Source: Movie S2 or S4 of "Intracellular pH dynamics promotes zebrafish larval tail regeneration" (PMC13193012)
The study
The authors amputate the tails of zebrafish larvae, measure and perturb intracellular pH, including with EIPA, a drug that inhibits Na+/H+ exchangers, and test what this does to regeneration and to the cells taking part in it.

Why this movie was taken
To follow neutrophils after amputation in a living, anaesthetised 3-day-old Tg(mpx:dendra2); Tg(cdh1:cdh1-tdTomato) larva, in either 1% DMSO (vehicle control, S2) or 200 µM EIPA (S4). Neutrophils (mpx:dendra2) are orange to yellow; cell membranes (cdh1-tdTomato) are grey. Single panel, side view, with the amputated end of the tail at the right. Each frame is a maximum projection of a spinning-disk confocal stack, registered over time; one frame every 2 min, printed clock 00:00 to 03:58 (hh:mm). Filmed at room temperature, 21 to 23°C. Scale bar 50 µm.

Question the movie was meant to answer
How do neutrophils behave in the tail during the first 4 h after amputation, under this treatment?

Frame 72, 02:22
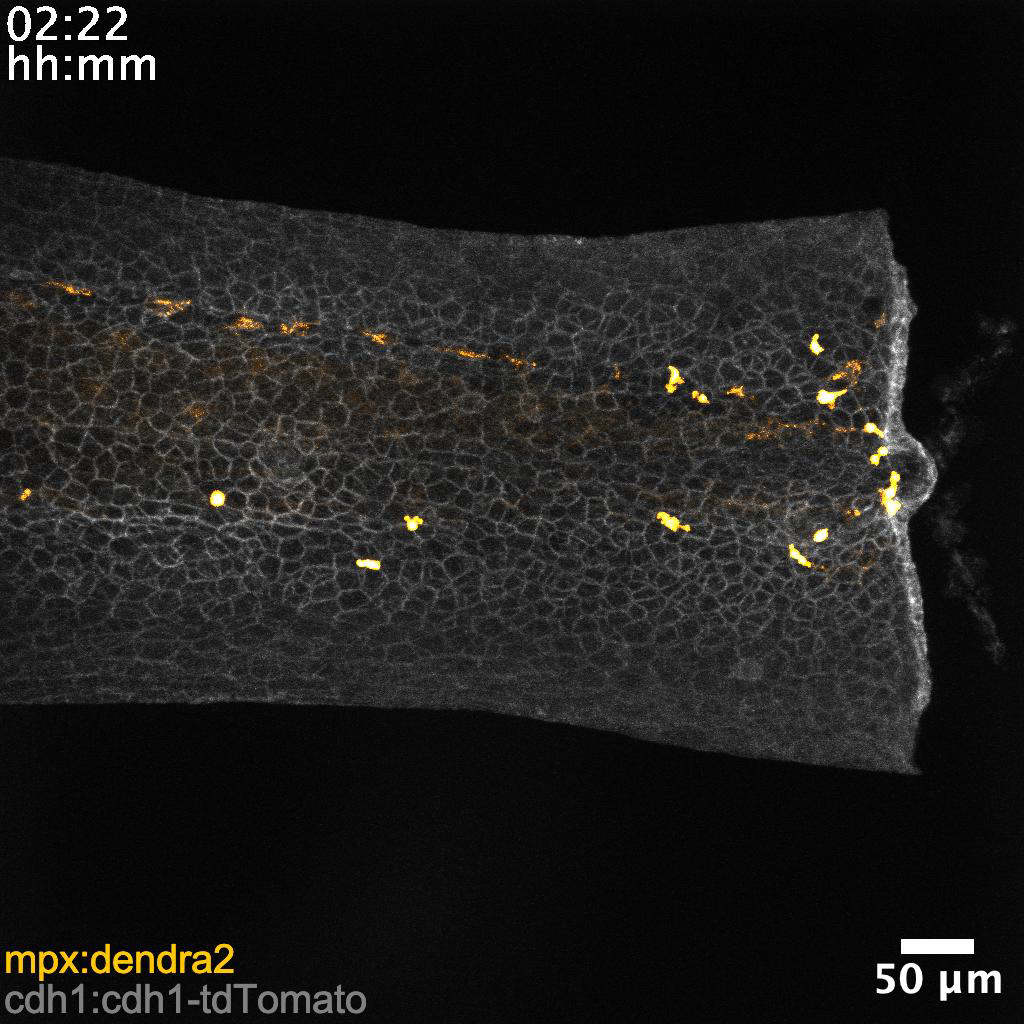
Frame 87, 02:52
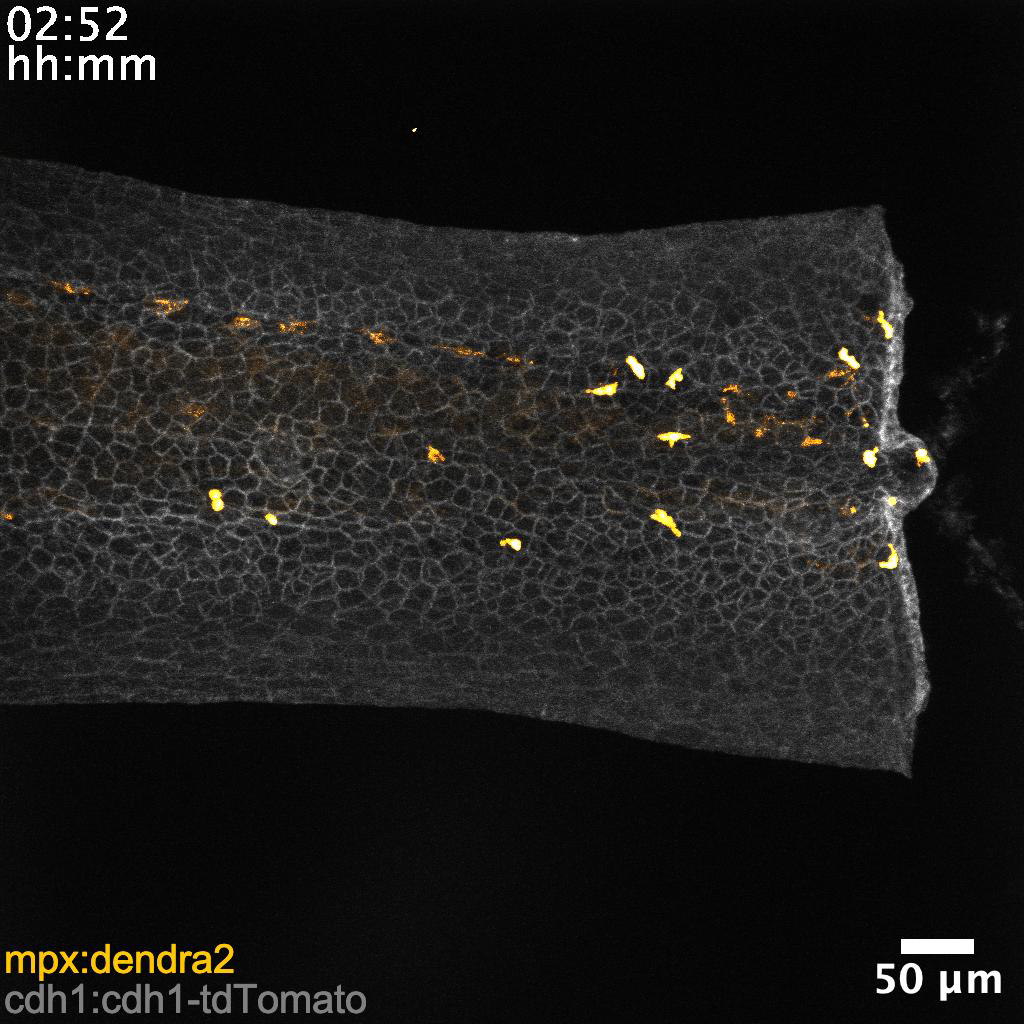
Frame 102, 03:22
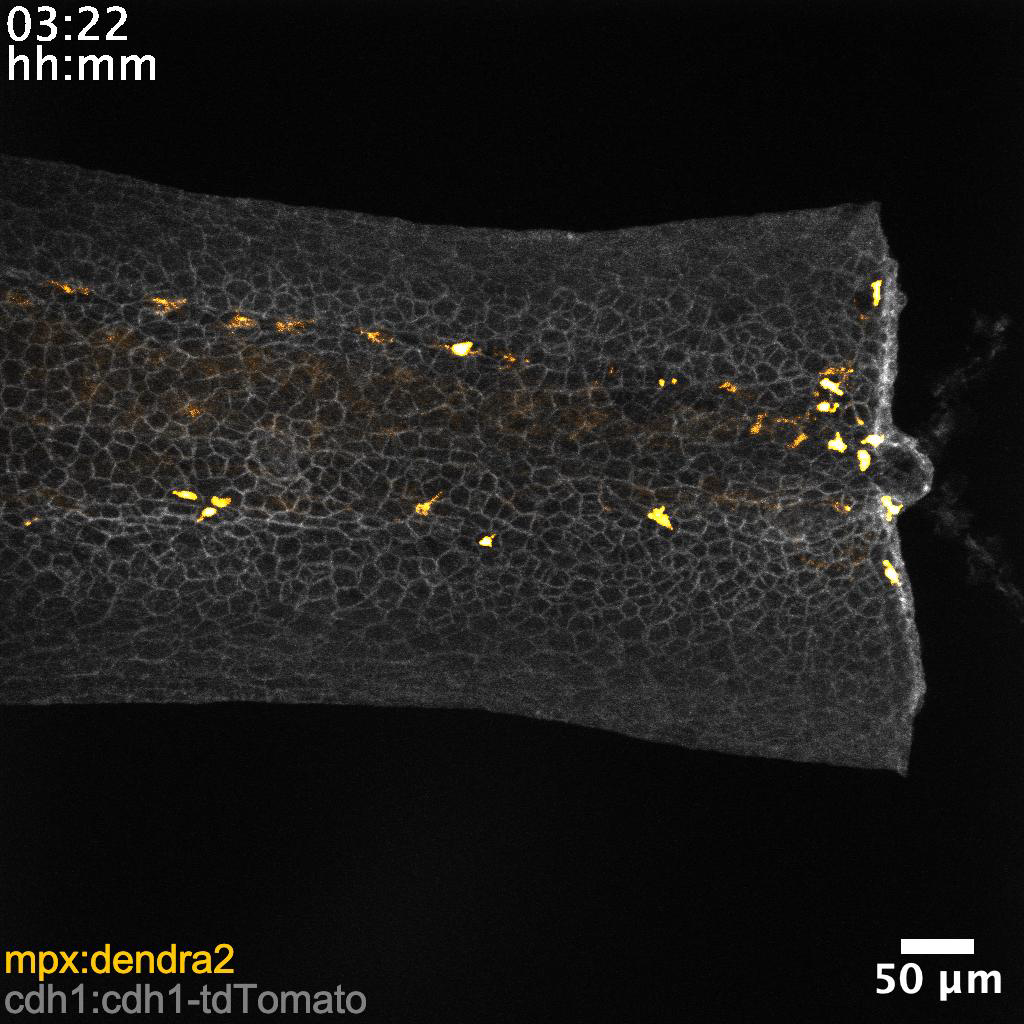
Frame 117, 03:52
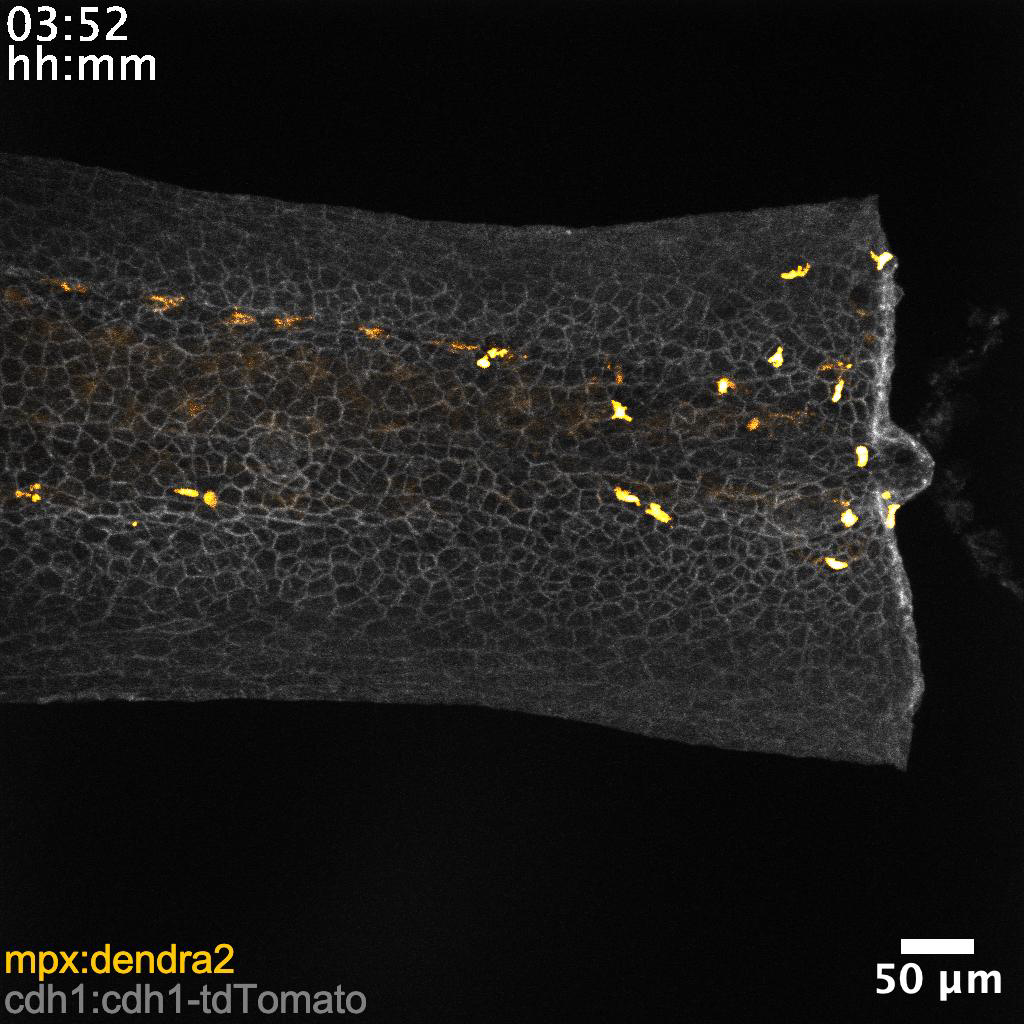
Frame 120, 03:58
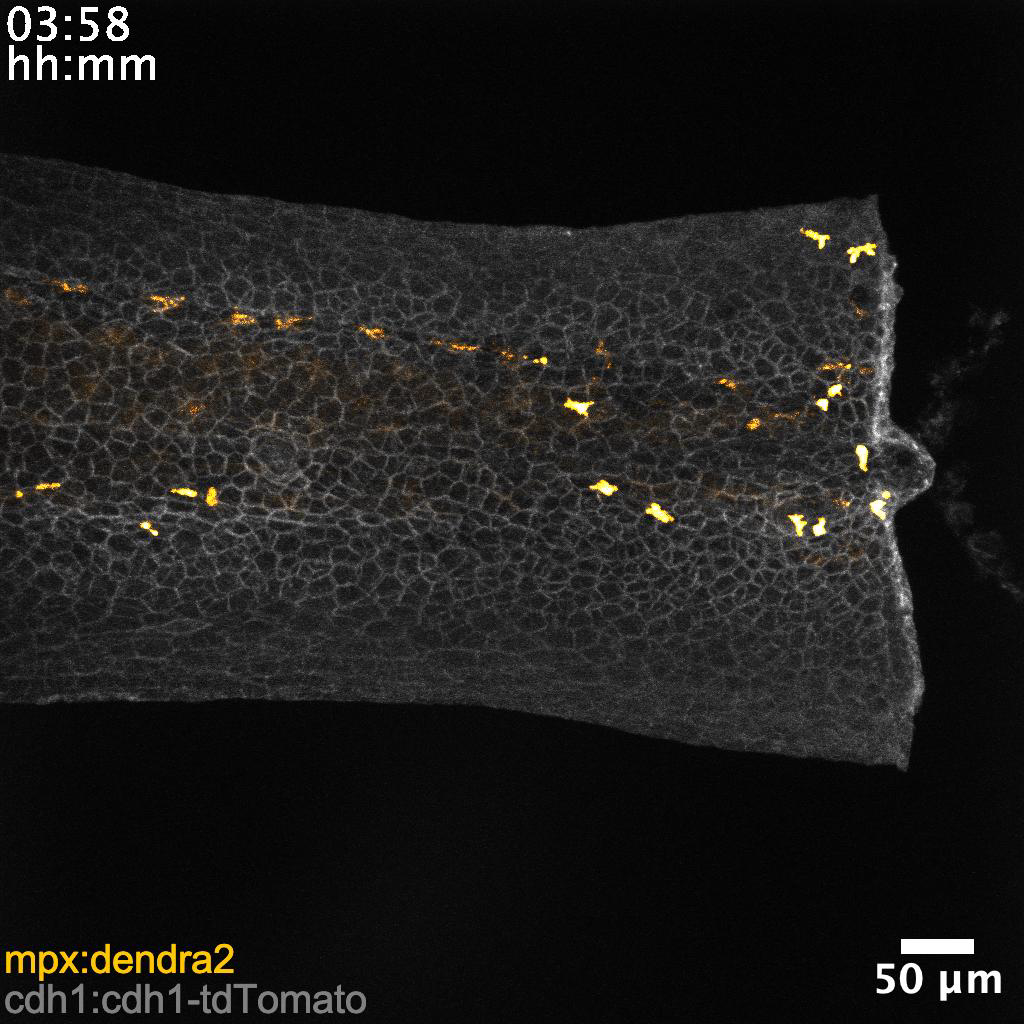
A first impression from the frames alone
Neutrophils seem to arrive by one route and leave by another: in along the ventral axis, out on the dorsal side. Seen: the early arrivals (00:00-00:32) come almost entirely as a file along the ventral axis. Most later cells that pull away from the wound do so dorsal to that line (00:44-00:54, 01:48-02:16, 02:36-03:02, 03:36-03:58). Even the late axial runner ends above the ventral line, while a follower is still coming in ventrally at 03:44-03:50. Inference: retreat may be guided by its own tissue path or cue rather than being the entry path run backwards. Alternatively, cells that explore the dorsal edge simply leave from there. One early file cell retreated close to the axis, so the split is not absolute.

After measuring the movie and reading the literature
Wound neutrophils enter low and wander back high
In one cut zebrafish tail, white blood cells crawled to the wound almost one-way along the lower body axis, while the seven checked long trips back inland ran nearer the body's midline and upper side, where traffic went both ways rather than along a dedicated exit.

First, what is missing: the reading needs other vehicle larvae, depth and a vessel marker, and none is available. In the one larva seen, the asymmetry is real, but 'in by one route, out by another' overstates it.

After correcting drift and removing autofluorescent spots, I made kymographs and short-range tracks. The ventral axis was close to one-way: 70-300 µm from the cut, cells travelled 973 µm woundward and 89 µm inland in the first 40 min, then 990 against 237 µm. All 7 checked inland crossings at 100 µm lay on or dorsal of the dividing line, one borderline. One early file cell did turn back near the axis farther inland.

The dorsal and midline tissue was a two-way road. After 40 min it carried 1320 µm woundward and 1817 µm inland. Three of the seven leavers later retreated more than 50 µm toward the wound, and two were lost soon after crossing. Time-matched comparisons of crossings or segments were not significant (p=0.09 and 0.14 after 40 min), although the path-length contrast survived, weaker after 114 min. Much of the picture is therefore early ventral arrival followed by later dorsal occupancy.

The simplest account is source and spread. Before the cut, neutrophils sit along the ventral axis. Afterwards the dorsal share of wound-edge cells rises from 35% to 70%. Earlier work describes departure as zero-drift diffusion and repeated shuttling. One test I ran goes against this account: given where edge cells stood before each exit, seven dorsal exits has a probability of about 0.02, or about 0.05 without the borderline cell. Two cells that left from near the ventral line moved dorsally as they went. Paths near the notochord are known for recruitment, so a structural channel stays possible, at about 20%.

Replication did not support the claim. The other amputated movie, probably drug-treated, has one long departure, dorsal and later reversing, and its inland zone leans the opposite way. The paper plots net dorsoventral displacement of near-wound cells, 12 fish per group; vehicle cells centre near zero and lean ventral. It does not discuss entry against exit position in the passages read.

Seen: one-way ventral and two-way dorsal traffic in one larva, probably vehicle. Untested: any cause, guided or random.

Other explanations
1) A separate return path over the flank or notochord (about 20%). For: position-only p=0.02; exits starting at y=347-507 near the wound cross at y=357-493. Against: the same band carries 1320 µm of woundward travel after 40 min, 3 of 7 reversed, one larva, no vessel label or depth.
2) Incoming ventral cells or their signals turn ventral leavers back (about 10%). For: ventral loops end by about 100 µm. Against: ventral inflow is sparse after 2 h, 1 crossing, yet ventral exits are still absent at 100 µm.
3) Projection, tracking or drift artefact (about 5% for the raw asymmetry). Drift corrected, kymographs agree, crossings checked by eye. Ventral exits inside vessels could be missed at 2-min sampling; not excluded.
4) Drug effect: unlikely for this movie, whose larva looks like the DMSO row of Fig. 6A (inferred).

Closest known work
Nearest: PMC3413999 (opened): neutrophils leaving tail wounds are best described by zero-drift diffusion. Same: weakly directed dispersal. Differs: measured from 4 h, no D/V routes in the passages read.
PMC3401556 (opened): review; neutrophils often shuttle between wound and vasculature before leaving, through tissue or vessels. Same: out-and-back trips. Differs: no D/V split in the passages read.
PMC7604347 (opened): recruitment to tail wounds mainly along the caudal vein, with more use of parachordal lymphatics and dorsal aorta after injury. Same: ventral entry, alternative paths nearer the notochord. Differs: entry and exit not separated by vessel; after heart injury neutrophils dispersed posteriorly and dorsally.
PMC6856356 (opened): Cxcr2 supports bidirectional motion and dispersal; no separate exit route in the passages read.
PMC4661044 (opened): photoconverted neutrophils leave from 6 h; no route in the passages read.
Left as new: only the one-larva D/V asymmetry of long inland trips (7 of 7).

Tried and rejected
Drift as the cause: rejected after re-registration. First-pass detections included autofluorescent spots and label text; later filtered. Dependence on the dividing line: sign unchanged from y=460 to 520. Strict 'in ventrally, out dorsally': rejected, dorsal woundward travel is large. 'Leaves from wherever it stands' as a full account: weakened by a check. Time-matched segment counts also not significant: after 40 min p=0.14, after 90 min p=0.32. Media-7 does not reproduce the zone-wide bias. Automatic identities swap near the wound, so fates after crossing are less certain than crossings. The first run for a check ended without its printout and was repeated.

